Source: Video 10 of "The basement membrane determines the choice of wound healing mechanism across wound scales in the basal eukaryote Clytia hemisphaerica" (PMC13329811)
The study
The authors wound the single layer of large, flat epithelial cells (about 50 µm across) on top of the bell of live, transparent Clytia medusae. They film how gaps of different sizes behave, and use drugs against actin or non-muscle myosin to separate the contributions of different cell activities.

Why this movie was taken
It is one of the drug tests on small wounds between cells (gaps about 1-3 cell widths across, made by scratching or gentle pressure; which was used here is not stated). The animal was treated with a low dose of latrunculin A (about 14 nM, 20 min before wounding), which sequesters G-actin and so limits new actin polymerization. Single-panel DIC (transmitted light), no fluorescent marker. Frames every 11 s; 114 frames, so about 21 min if none were dropped. Time after wounding at the first frame is not given; no clock or scale bar is visible. Frames were computationally aligned, so black borders can appear.

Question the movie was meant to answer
How do small epithelial wounds and the cells around them behave over time when actin polymerization is partly inhibited?

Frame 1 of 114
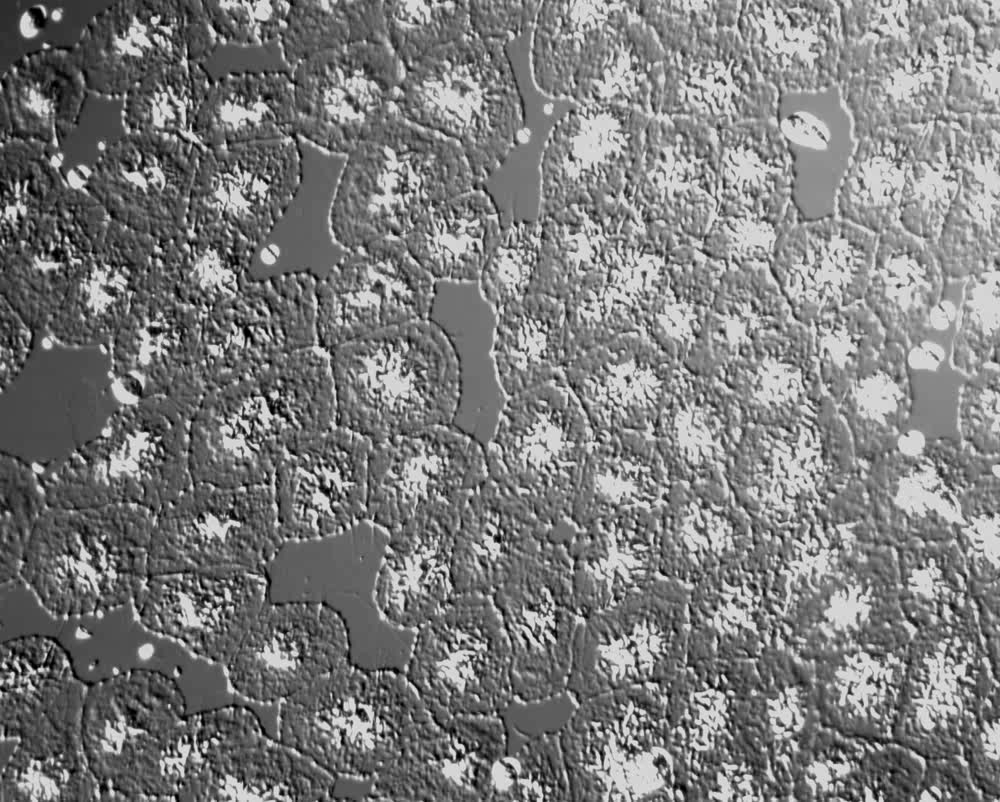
The exumbrellar epithelium of Clytia is a single sheet of broad, thin cells joined edge to edge over the transparent, acellular mesoglea. DIC outlines many cell borders and shows a rough, refractile cluster in the middle of most cells, probably organelles or granules around the nucleus. Here the sheet is interrupted by about a dozen separate gaps, whose smooth, featureless floors are probably bare matrix. Most of the gaps are elongated or angular, and their corners often run into junctions between neighbouring cells, as expected if cells were lost or pulled apart. Rounded refractile bodies in several gaps are probably remnants of damaged cells.

In earlier work on this epithelium, cells at a wound margin extended actin-driven lamellipodia over the matrix, met across the gap and sealed it; actomyosin contraction along the edge can also help. Latrunculin A sequesters G-actin, so a low dose should weaken protrusion first while leaving some existing filaments and myosin able to pull. The test is whether these gaps still close, stall or widen.

For now the sheet between gaps looks continuous and its cells remain spread. The margins are sharp, without obvious broad lamellipodia, though very thin ones could be missed. One frame cannot show whether the edges are moving.

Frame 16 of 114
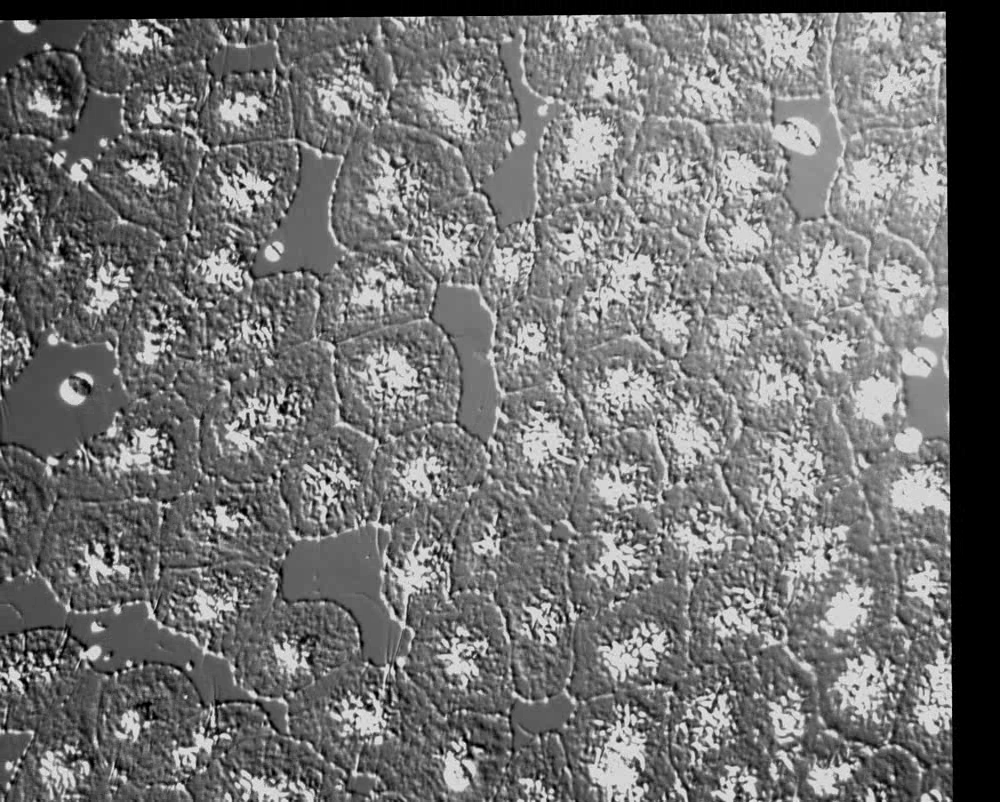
Over these roughly 2 min 45 s the epithelium closes its gaps at a modest but general pace, losing about 18% of the bare area in the gaps that can be followed. The small gap near the bottom has lost its pointed tail. Beside the L-shaped gap, the cell lying in the bend has advanced, so its margin is now smoothly rounded, the lower arm is slimmer and the gap is about a quarter smaller. The broader central and upper gaps keep their general outlines but also lose about 10-15%, so wide margins are advancing too and none is giving way.

Cells across the field sit slightly closer together, by about 2% along one axis. That is small beside the loss of gap area, but if the shortening were taken up mainly in the gaps it could supply part of it. No broad lamellipodium is visible, so thin residual protrusions, contraction of the cell edge or passive shortening could each contribute; DIC cannot separate them here.

The refractile body at the edge of the large left gap has moved out over its floor, which fits loosely attached cell debris rather than part of the sheet.

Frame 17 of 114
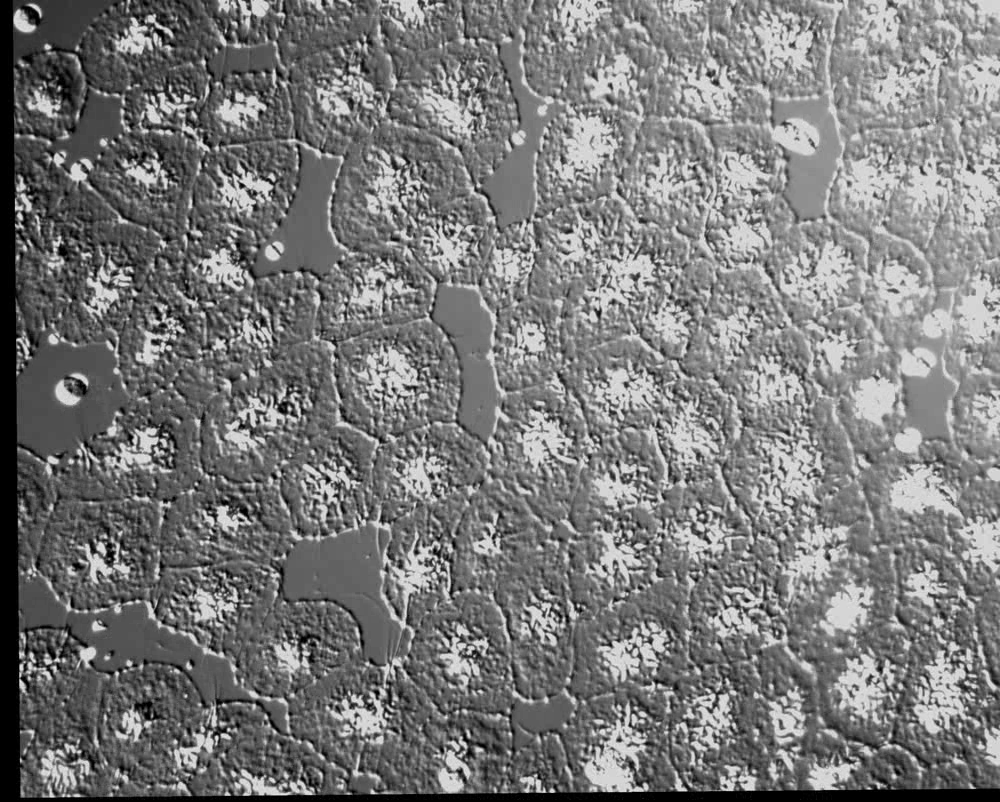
The epithelium does not visibly change over these 11 s: gap margins, cell borders and the central granule clusters all keep their positions relative to one another. The field of view jumped sideways, but the sheet moved as one piece, so the animal or stage probably shifted and this is not cell migration. No gap widened with the shift, which suggests that the partly actin-depleted margins still hold together. Any closure is too slow to resolve in this time, consistent with the small gains over the previous minutes.

The shift brings the far side of the right-hand gap into view. Intact, spread cells border it there with a scalloped margin, and its upper end narrows to a thin channel between neighbours. It is therefore a small, enclosed wound like the others, and that narrow end is where closure might be expected first. The rounded bodies along its opposite side are probably remnants of damaged cells.

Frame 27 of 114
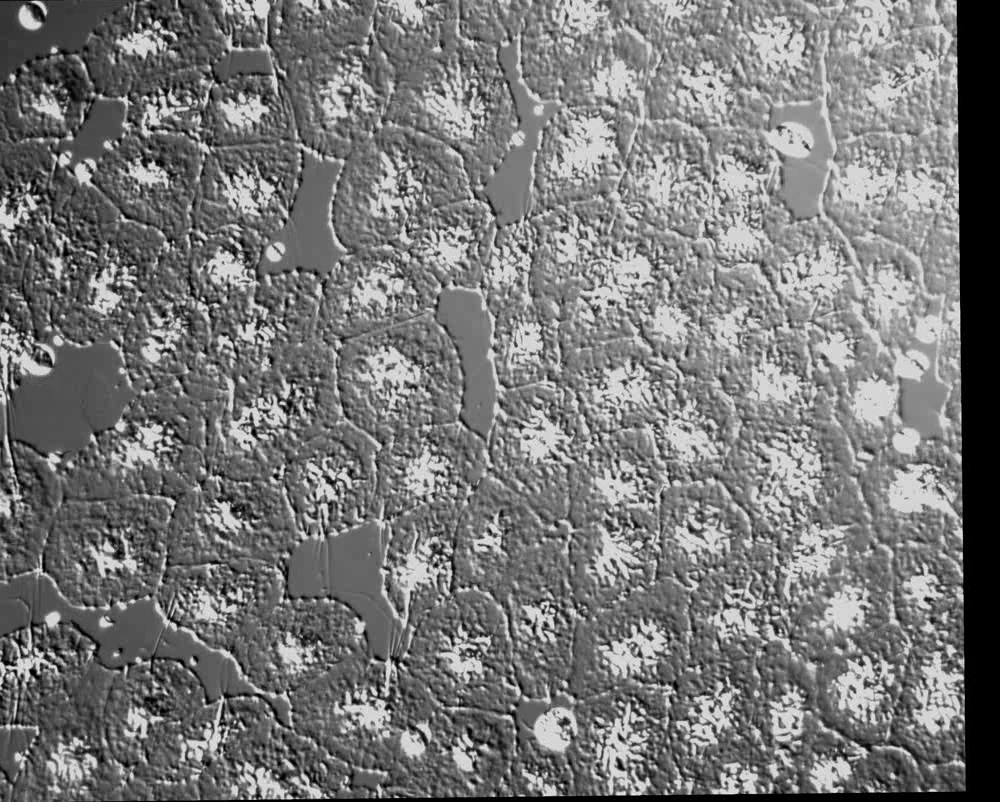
The epithelium keeps closing its gaps while the layer beneath it buckles. Over these 110 s the central, upper, L-shaped, right-hand and top-left gaps each lose roughly 12-15% of their bare floor. Fine, straight parallel lines, few before, now cross the L-shaped and lower-left gaps and continue under the neighbouring cells. They are therefore probably creases in the mesoglea and its basement membrane and not cell protrusions.

The cells also sit about 1% closer together in each direction, so the bell surface is probably shortening, by movement, relaxing tension or the pull of the sheet itself. Because the gaps are the soft, empty part of the sheet, this shortening may be concentrated in them and explain part of the closure. The margins show no visible broad lamellipodia and the cells stay joined as the substrate buckles, which suggests adhesion is largely intact with G-actin limited.

Several refractile bodies drift the same way, one across intact cells to the small bottom gap, another toward the edge of the large left gap. They are probably loose debris carried by fluid, so the covered part of the bottom gap has not healed. Bodies in the right-hand gaps stay attached.

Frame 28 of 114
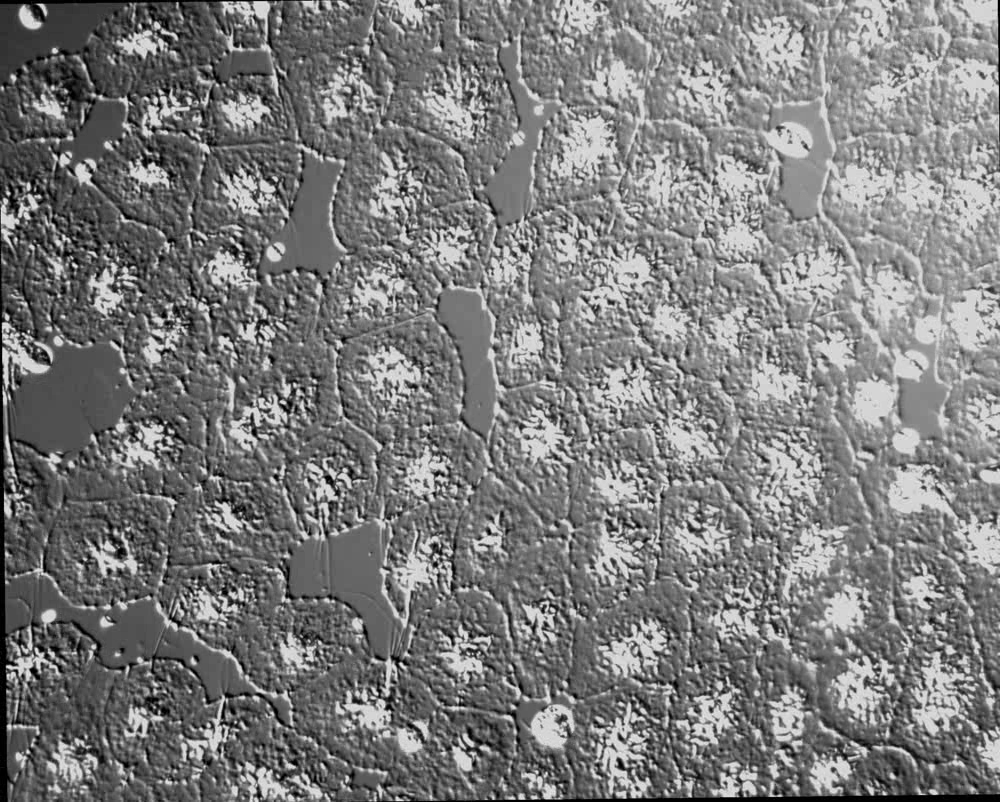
The epithelium holds its shape over these 11 s. The gap margins, cell junctions and central granule clusters keep their relative positions, and no gap measurably closes or widens. The field shifted again, bringing back intact, spread cells beyond the right-hand gap, but the sheet moved as one piece, so this is displacement of the animal or stage and not migration. That gap's narrow upper end is still open, so its neighbours have not yet sealed even where they lie closest.

The creases still cross the L-shaped and lower-left gaps, so the bell surface has probably not sprung back to its earlier length. The cells stay joined and spread over it, which suggests that adhesion tolerates the deformation despite limited G-actin. Some loose debris near the bottom gap shifts slightly while the margins stay put, as expected if fluid carries it. An interval this short cannot distinguish slow protrusion from a real stall.

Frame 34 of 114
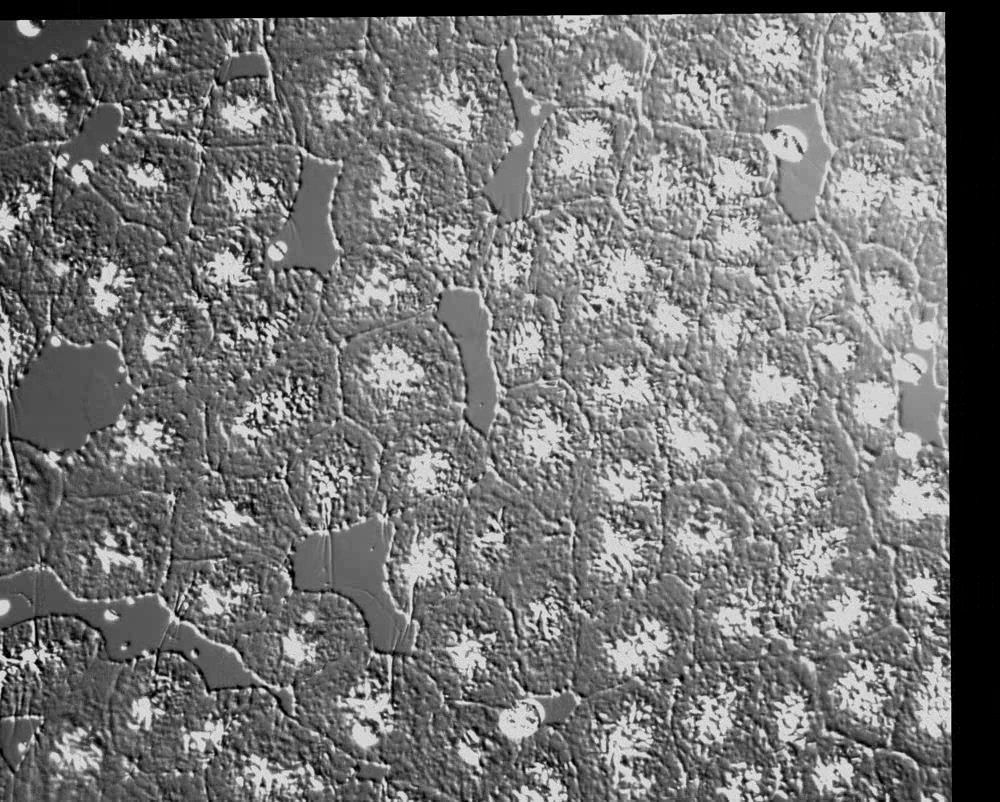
Opposing margins draw together at the narrow ends and also along some wide gaps in these 66 s. At the lower-left gap, cells come closer along its tapering tail, leaving a thin channel and a tiny pocket at the end. The central, upper-left and upper gaps each lose about a tenth or slightly more of their bare floor, and the small gap near the top left looks rounder at its corners. The large left and right-hand gaps keep their size. No lamellipodium is resolved, so residual protrusion, edge tension or continued shortening of the surface could each account for this.

The large refractile body slides off part of the small bottom gap and uncovers smooth, bare matrix, confirming that this wound had been hidden and not healed. Another body leaves the edge of the large left gap without the margin following, so both are probably loose debris moved by fluid.

Creases beside the L-shaped gap's lower arm have faded while others persist, which suggests that the mesoglea is partly relaxing there or its strain is shifting. The cells remain joined through this, so their junctions appear to withstand the strain despite limited G-actin.

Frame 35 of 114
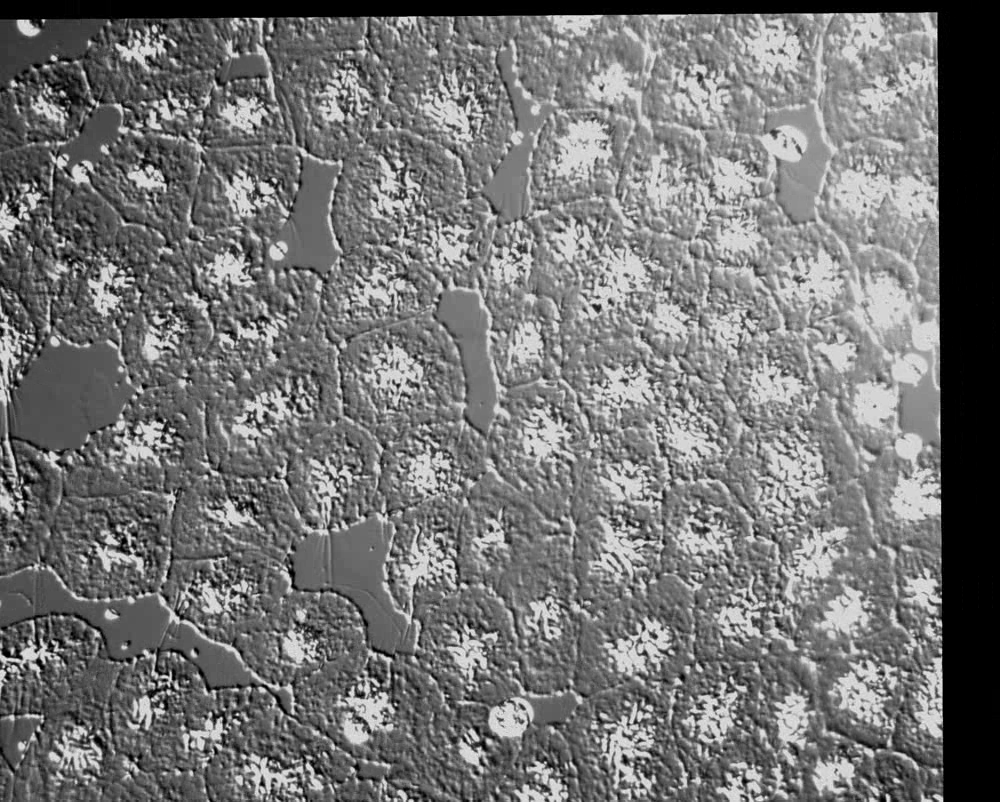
The epithelium does not visibly close or widen its gaps over these 11 s. The margins, junctions and central granule clusters keep their relative positions, the lower-left gap keeps its thin tail and end pocket, and the creases across it and the L-shaped gap persist. This fits protrusion too slow to register in one interval, though it cannot distinguish slow closure from a stall.

The loose bodies near the bottom and lower-left gaps all shift the same way relative to the cells, and the large one exposes a little more bare matrix at the bottom gap. Their shift is about as large as the field's own displacement, so they stay nearly still while the sheet moves. They are therefore probably resting against the coverslip or in still fluid as the animal slides beneath, which weakens my earlier suggestion that fluid carries them. Bodies at the two right-hand gaps travel with the sheet, so those are probably attached remnants of damaged cells.

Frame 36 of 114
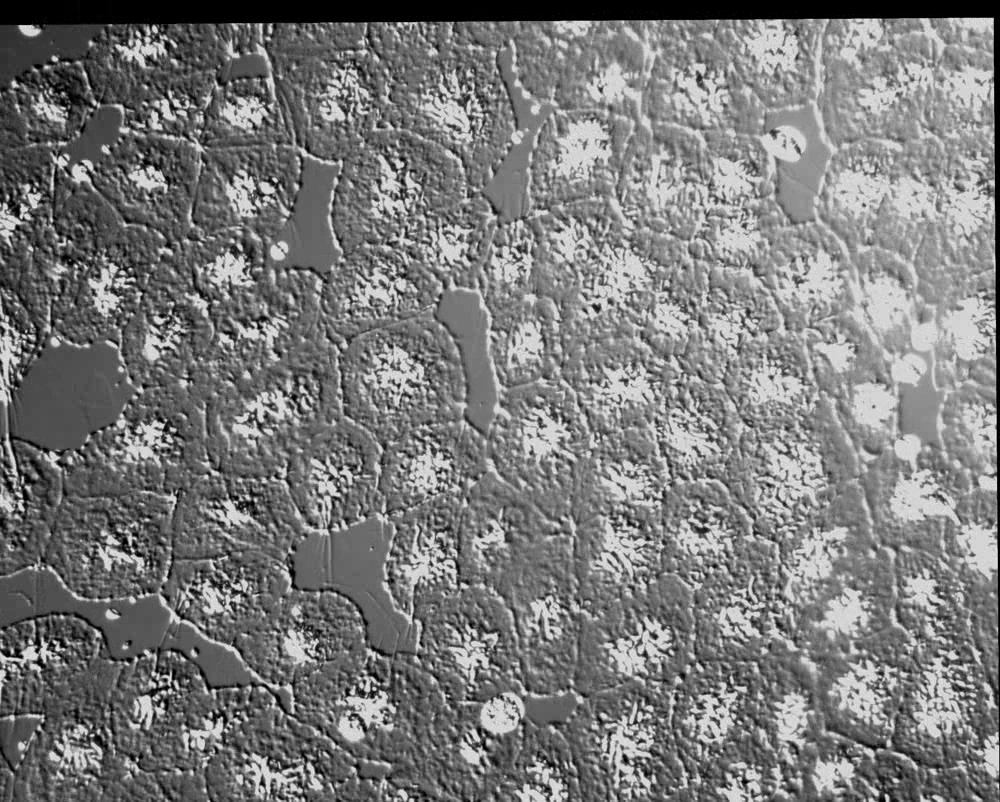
The epithelium neither visibly closes nor widens its gaps over these 11 s. Its margins and junctions keep their relative positions even as the field jumps and intact cells beyond the right-hand gap return to view. Those cells remain spread and joined, and the sheet moved as one piece, so this is displacement of the animal or stage, not migration. The right-hand gap is still open, with rounded remnants clustered at its narrow upper end, where any sealing would be hard to see. Creases persist across the L-shaped and lower-left gaps, so the mesoglea has probably not relaxed yet.

The large loose body slides slightly farther off the bottom gap, exposing a little more matrix without healing or retraction there. It slips about as far relative to the cells as in the previous interval, although the field jumped several times farther. The jump therefore probably moved animal and debris together, as a re-centred stage would. The slow, steady slip fits either drift in the fluid over the animal or debris held against the coverslip while the animal creeps beneath it.

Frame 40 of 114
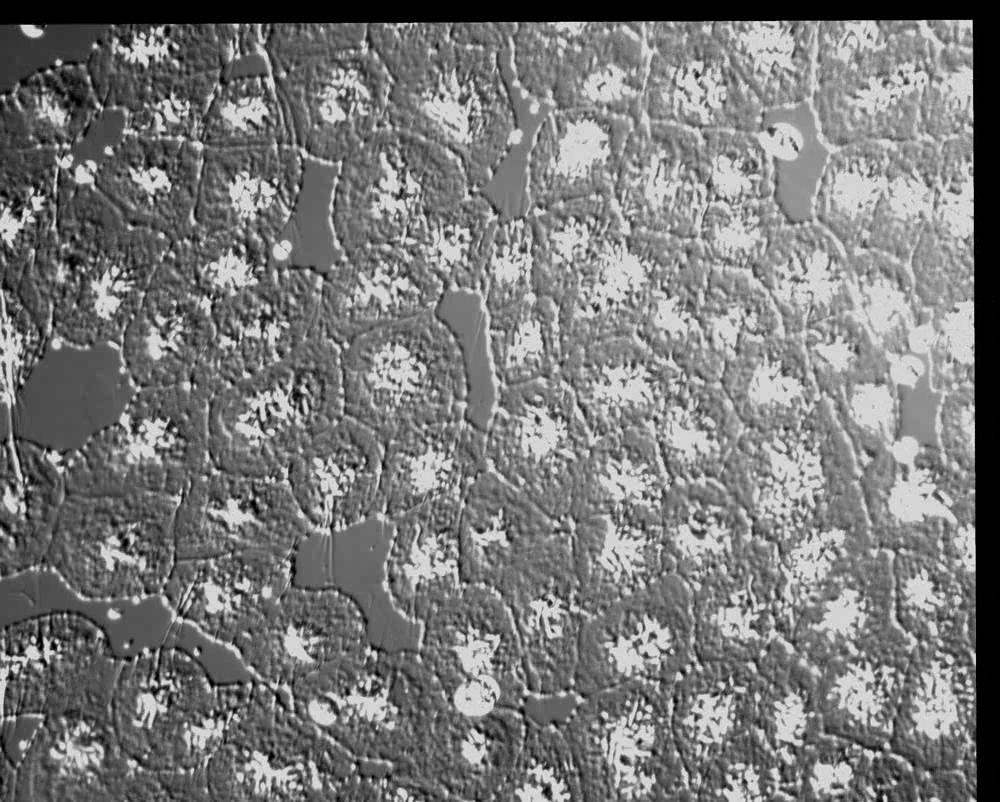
The cells beside the lower-left gap appear to bring their margins together along its tapering tail. Over these 44 s the thin channel and end pocket collapse to a line resembling a cell border, leaving a blunt tip where the open gap now ends. This supports narrow ends sealing first, since neighbours there need only a slight advance. DIC cannot show whether they have formed a junction, or whether residual protrusion or edge tension brought them together. The central gap also slims, losing about a tenth of its bare floor, and so does the channel at the top of the upper gap. The L-shaped, right-hand and large left gaps barely change, and no lamellipodium is resolved.

Creases fade at the end of the L-shaped gap's lower arm but become clearer near the lower-left gap's neck and across the central gap. The mesoglea is therefore probably redistributing strain, not simply relaxing. The cells on either side of the central gap come closer by about the amount it slims, so passive shortening may have helped there and along the tail.

The large loose body now lies clear of the bottom gap, which remains open bare matrix.

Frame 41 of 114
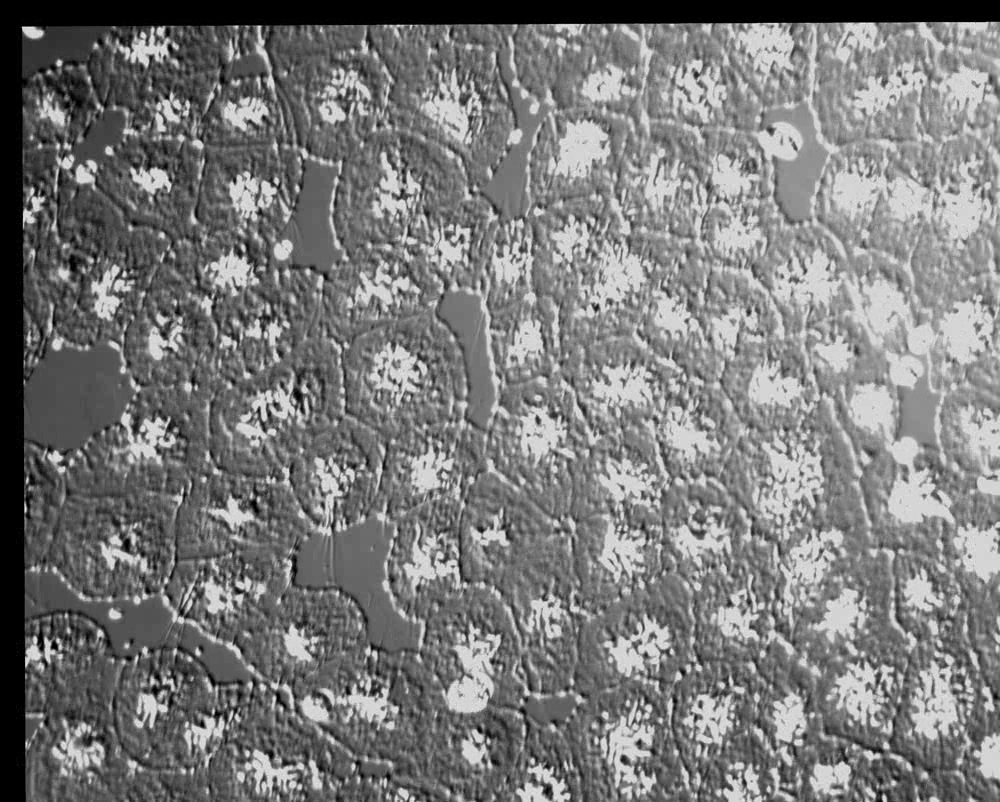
The epithelium neither closes nor opens its gaps measurably over these 11 s. The collapsed tail of the lower-left gap still looks like a cell border and has not reopened, so the apposition there has held for at least one more interval, although DIC still cannot show whether a junction has formed. Creases persist across the L-shaped, central and lower-left gaps without the margins tearing back, so the cells still withstand the strain with G-actin limited.

The field jumps again and shows spread, joined cells beyond the right-hand gap. The sheet moves as one piece, so this is animal or stage displacement and not migration. That gap stays open, with its rounded remnants still attached.

The two loose bodies near the bottom and lower-left gaps both slip slightly the same way across intact cells. The larger one slips by about its usual amount despite the jump, so the slip is a steady drift relative to the sheet and not a response to the jump. Fluid flow or contact with the coverslip could each produce it.

